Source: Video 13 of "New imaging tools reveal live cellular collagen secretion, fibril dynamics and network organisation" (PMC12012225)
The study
The authors tag the type I collagen chain Col1α2 with the bright green fluorescent protein mNeonGreen (mNG-Col1α2) and film cultured human cells, to follow collagen inside the cell and after it is deposited outside.

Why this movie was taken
It is one of the long time-lapses of collagen deposited by Saos-2 osteosarcoma cells, which also make their own type I collagen. Cells were transfected with mNG-Col1α2, given ascorbic acid and grown on fibronectin-coated glass. Imaging was by spinning disk confocal (100x lens) at 37 °C. There is a single cropped panel with one marker, shown in inverted grey: darker means more mNG-Col1α2. Cell bodies are not separately labelled. Frames are 5 min apart; about 45 frames, so roughly 3.7 h. No clock or scale bar is visible in the frames supplied.

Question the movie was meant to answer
How does the labelled extracellular collagen in this small field change over hours, if at all, and where, in what direction and how steadily?

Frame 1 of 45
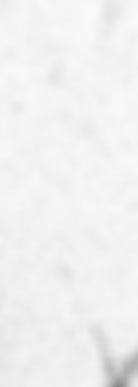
Saos-2 cells, which are osteoblast-like, build type I collagen from two α1 chains and one α2 chain. The chains fold into a triple helix in the ER, where ascorbic acid keeps the prolyl hydroxylases active so that the helix is stable at 37 °C. In other work, the secreted procollagen loses its propeptides and assembles into fibrils, often guided by fibronectin and by integrin-driven pulling from cells. Here mNG-Col1α2 reports only the tagged α2 chains, presumably co-assembled with the cells' own collagen, so unlabelled fibrils and the cells themselves go unseen. The movie asks whether deposited collagen lengthens, moves or is remodelled over hours.

At the start, most of this field holds almost no detectable labelled collagen, just faint specks near background that could be small deposits or noise. The exception is at one end, where two collagen strands converge in a V. mNG-Col1α2 is densest at their junction, probably because strands overlap or bundle there. One arm fades to a blunt free end pointing into the empty area; the other leaves the crop. That end could be a growing tip, a static end, or a fibre rising out of the focal plane; a single frame cannot say which.

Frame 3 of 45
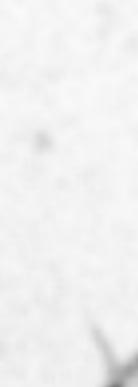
The free collagen arm is moving rather than clearly growing. Over 10 minutes it swings upright about the junction and then leans back close to its starting angle, while the junction and the other arm stay roughly in place. Its tip reaches slightly farther into the empty area at the midpoint, then falls back, so there is no net lengthening beyond this wobble. A strand that pivots from its base is probably tethered at the junction but not firmly bound to the fibronectin-coated glass along its length. Thermal or fluid motion, or tugging by an unseen cell, could drive the swing, and tilting through the focal plane could alter its apparent length.

The faint specks seen at the start do not persist, which argues against their being fixed deposits. One denser mNG-Col1α2 spot is now present in the open area, absent 5 minutes earlier. It could be a drifting collagen aggregate or a carrier inside an unlabelled cell; one frame cannot tell.

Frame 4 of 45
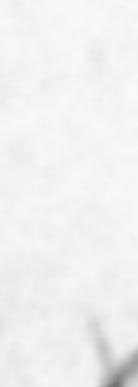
The free collagen arm is still mobile at its base: over these 5 minutes it stands slightly more upright, and its faint tip reaches a little farther into the empty area, while the junction and the thicker arm hardly move. This is the direction in which fibril extension would show, but the gain is small and the previous swing also lengthened the arm briefly before it fell back. Tilting into the focal plane or straightening under a light pull would look the same as adding collagen at the tip, so growth would need the gain to persist.

The mNG-Col1α2 spot in the open area has gone, so it was not a lasting deposit that could seed a new fibril there. It probably drifted away or left the focal plane, whether as a loose aggregate or a carrier inside a cell. The faint smudges elsewhere are too close to background to be identified as the same object.

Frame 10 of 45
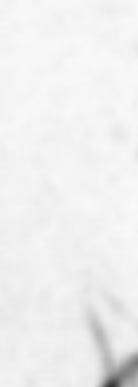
A second, much fainter collagen strand has joined the scene. It enters from the side of the crop and slants toward the free arm's tip. It first shows clearly about 10 minutes into this half hour, already at most of its visible length, and stays to the end with small shifts in position and contrast. A strand appearing nearly whole between frames 5 minutes apart more probably swung or settled into the focal plane than assembled there, although gradual mNG-Col1α2 incorporation into an unlabelled fibril is possible. No join with the free arm can be seen.

The free arm now holds its angle better, and its tip has kept the small earlier gain with perhaps a slight further advance. That weakens the idea of a purely reversible wobble, but the gain remains close to the frame-to-frame variation. The arm looks denser at the end, which could mean added collagen or better focus. Isolated spots still come and go without settling, so none is seen feeding the arm.

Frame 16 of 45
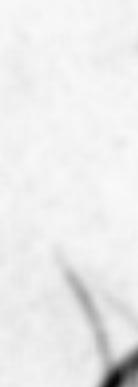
The free collagen arm is now extending into the empty area, and this time the gain lasts. Over 30 minutes its visible length grows by roughly three-quarters from a nearly fixed base, well beyond the scatter of the early wobble. The advance is somewhat uneven: the faint tip moves out early, the new stretch fills in, progress slows, and the tip moves out again over the last 10 minutes.

The arm also leans and bows away from the fainter strand, so it is flexible and probably still not bound along its length. The densest mNG-Col1α2 along the arm shifts outward as well, though less far than the tip, which could mean that an existing fibre is being drawn out of the junction. The arm's lower part also becomes two to three times denser as it lengthens, so stretching a fixed amount of labelled collagen cannot explain the change; more must be added, slide in or come into focus. Tip assembly, or labelling of an unlabelled fibril, remains possible. No spot is seen joining the tip; the one bright deposit in the open area vanishes within 5 minutes. The junction and thick arm look denser at the end, so the base is not visibly depleted.

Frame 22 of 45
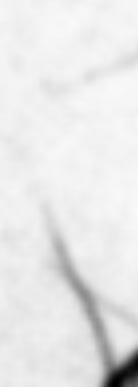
The free collagen arm keeps extending, by roughly a third of its visible length in 30 minutes, from a nearly fixed base. Its tip jumps ahead early, stalls for about 10 minutes, then advances again. A denser, slightly kinked stretch creeps outward for about 25 minutes, less than half as far as the tip, but in the last frame the arm is densest lower down, where the fainter strand meets it. This gives little support for one fibre being drawn along as a unit. The arm gains mNG-Col1α2 along its whole length while it lengthens, so added collagen or better focus is needed as well.

The fainter strand now appears to meet the arm midway, where the arm bends in the last frame. The apparent contact opens and closes beforehand, so a stable crosslink is unproven; overlap at different depths would look similar.

Far ahead of the tip, a new mNG-Col1α2 strand enters from the side about halfway through. Its tip advances steadily for 10 minutes, then a faint, patchy stretch appears ahead of it, so that it reaches most of the way across in the last frame. Directional growth from outside the crop would look like this; the final faint leap could be sparse new label or a part coming into focus. It remains separate from the arm.

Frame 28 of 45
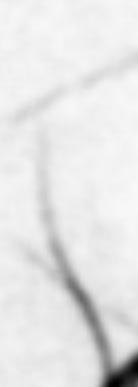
The free collagen arm is still extending from its fixed base, gaining roughly 40% in visible length over 30 minutes. The tip creeps forward, jumps about 15 minutes in, pauses, then jumps again. Behind it, the boundary between the densely and thinly labelled parts of the arm stays in place. If the whole fibre were being pulled out, that boundary should travel with the tip, so collagen addition along or at the end of a stationary strand fits better; sliding of a thin fibre along the thick one, or movement into focus, remains possible. mNG-Col1α2 spots beside the tip early on vanish within minutes without visibly becoming part of it.

A faint fibre now emerges from the arm on the side opposite the fainter strand, nearly in line with it. Probably this is one strand that crosses or briefly runs along the arm, rather than a new branch. The arm is densest between the two, as overlap or bundling would produce, though added collagen is not excluded.

The far strand fills its gaps and keeps advancing across the field, at a pace broadly like that of the arm. The arm's tip now lies just short of it, without visible contact.

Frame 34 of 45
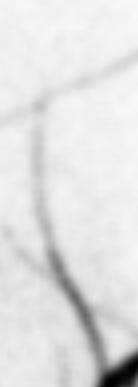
The free collagen arm pauses just short of the far strand and then appears to reach it. Its tip advances only slightly for about 20 minutes while the stretch behind it becomes denser, then closes the gap over the next 5 to 10 minutes. In the last frame the far strand bends slightly at the meeting point, where mNG-Col1α2 is denser, but the arm is thinly labelled just below it. This could be a new crosslink, or strands overlapping at different depths; lasting contact or shared movement would favour a link.

Densening with little tip advance suggests collagen joining an already extended strand, or its far end settling into focus, more than continuous pulling. The far strand now spans the field, after its faint end came and went.

The faint strand still meets the arm from both sides, supporting crossing or bundling over branching. Another faint strand appears beside the junction about 20 minutes in and persists, either growing in from the side of the junction or moving into focus. One isolated spot vanishes within 5 minutes without joining a fibre.

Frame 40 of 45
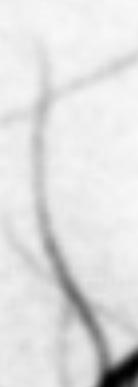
The free collagen arm does not end at the far strand: its tip crosses it and is visible beyond within about 10 minutes, advancing into the empty area and then nearly stalling from about 15 minutes on. This makes a crossing more likely than an end-to-end join. The thinly labelled gap just below the crossing fills in.

The far strand now meets the arm at slightly different levels on its two sides, and the arm bends there. The two strands probably run together briefly, as adhesion or bundling would produce, although overlap in depth remains possible. The new stretch is thinly labelled at first and then denser, which fits added collagen at the tip or along a faint fibre; pulling by an unseen cell and movement into focus are not excluded.

The strand beside the junction stays short at first, then extends quickly over the last 10 minutes until it seems to touch the arm, by growth or movement into focus. Spots appear near the strands but vanish within minutes, so none is seen becoming part of a fibre.

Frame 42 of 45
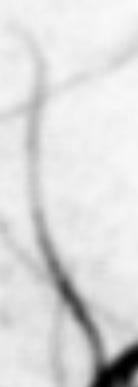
The free collagen arm is extending again, but its leading end now turns sideways instead of continuing straight. Beyond the far strand, the faint tip curves over within 5 minutes, then reaches farther as a clearer hook by 10 minutes. A free end can curve like this if it is flexible and little constrained by the glass. An unseen cell could be pulling it in a new direction, or mNG-Col1α2 could be revealing more of an already curved fibre; movement into focus remains possible.

The junction and neighbouring strands shift the same way as the arm, so that small sideways displacement may be field drift, whereas the hook is a change in the arm's own shape. The crossing persists through it, supporting brief bundling or adhesion without proving a crosslink.

Near the fainter strand's crossing, the arm becomes about a third denser in the last 5 minutes. The junction darkens in the same step, so better focus probably contributes; overlap or tighter bundling could add to it. Steady collagen assembly alone would not be this abrupt.

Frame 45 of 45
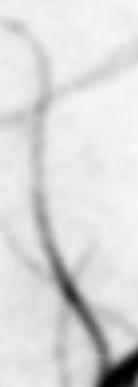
The free collagen arm keeps its hook, which persists for 15 minutes, so this is a lasting bend rather than a brief flick. Its leading end now reaches the crop edge, so further extension cannot be measured. The curved stretch gains mNG-Col1α2 signal, finally with a dense patch near its end, from added collagen, sliding or better focus. Lower down, the thinly labelled part just beyond the dense stretch darkens, while the dense stretch itself stays where it was. That fits collagen joining a stationary strand, or better focus, rather than the whole fibre being drawn along.

A short strand appears on the arm's far side, hinted at after 5 minutes and clear by 10. It roughly continues the strand beside the junction, so that strand probably crosses the arm rather than ending on it. The arm's density concentrates there, as overlap or bundling would produce.

Over the movie, this collagen extends from a tethered base, outward then sideways, into a crossing network. After a first 45 minutes of wobble and little gain, its visible length increases at a nearly constant average pace, with short pauses and catch-up steps. Without cell or whole-fibre labels, assembly, sliding and pulling cannot be fully separated.

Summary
Saos-2 cells secrete type I collagen, which assembles into fibrils outside the cell. mNG-Col1α2 reports only tagged collagen, so cells and unlabelled fibrils go unseen. At the start, two strands meet at a dense junction beside nearly empty space, and the short free arm swings about its base. A faint strand appears at about 25 min. From about 45 min the arm extends at a nearly constant average pace, about one starting arm length every half hour, bowing as it goes and becoming denser behind its tip. A far strand enters ahead of it at about 90 min and advances across the field at a broadly similar pace. The arm pauses just short of that strand from about 135 min, reaches it at about 160–165 min, is visible beyond it by about 175 min, and hooks sideways from about 200 min to the crop edge by 220 min. Other strands meet or cross it, and signal concentrates at one crossing. The result is a sparse crossing network with a nearly fixed base and a flexible leading end. The movie is best explained by directional addition of labelled collagen, but sliding along hidden fibres, pulling by unseen cells and movement into focus could each contribute.

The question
Largely answered for what changes, where and how steadily; only partly for how. The free arm's visible length grows roughly six- to sevenfold by frame 40, outward from a nearly fixed junction, then turns sideways (frames 41–45). After early wobble with little gain (frames 1–9), its length rises almost linearly with time to the end; departures from that line are mostly about the size of one 5-minute step, including a 20-minute pause before the far strand (frames 28–32) that follows a forward jump and is then made up. New strands enter from the side (frames 6 and 19) or beside the junction (about frame 32). This matches the paper's description of Movie 13, linear and directional fibril growth, better than Movie 17, in which two fibrils grow toward each other and along one another. Cells, total fibrils and depth are not visible, so assembly at the tip cannot be fully separated from labelling, sliding or drawing out of an existing fibre. Without a scale bar, no absolute speed can be given.

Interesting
1. The arm thickens while it lengthens, and its pattern mostly does not travel with the tip. A dense stretch creeps outward early (about frames 14–21), but more slowly than the tip; after that, the dense part of the arm changes place very little while the tip goes on far ahead. Drawing out of the whole fibre is therefore unlikely after about 105 min, with moderate confidence, because the texture is faint. In cell-free experiments, isolated collagen fibrils also lengthen steadily by growth of new tapered tips (PMC2887488). Photobleaching a mark on the arm would test it: a mark that moves outward indicates transport, while a stationary mark behind an advancing tip indicates addition there.

2. The junction and thick arm become denser while the free arm lengthens, so the base shows no sign of feeding it by depletion. Continued deposition or bundling there is possible. The density gain is clear for about the first 2 hours, after which the junction is close to the darkest shade the display can show; its cause is uncertain because focus may contribute. Intensity summed through z-stacks, with and without blocked secretion, would help.

3. Strands cross the arm and persist, with local bends and denser signal, notably at the far crossing (frames 34–45) and the lower one (frames 42–45). This could be adhesion or bundling; confidence is moderate for crossing and low for linkage. Depth-resolved imaging, pulling one strand with a micropipette, and the lysyl oxidase inhibitor BAPN would test contact, mechanical coupling and covalent crosslinking.

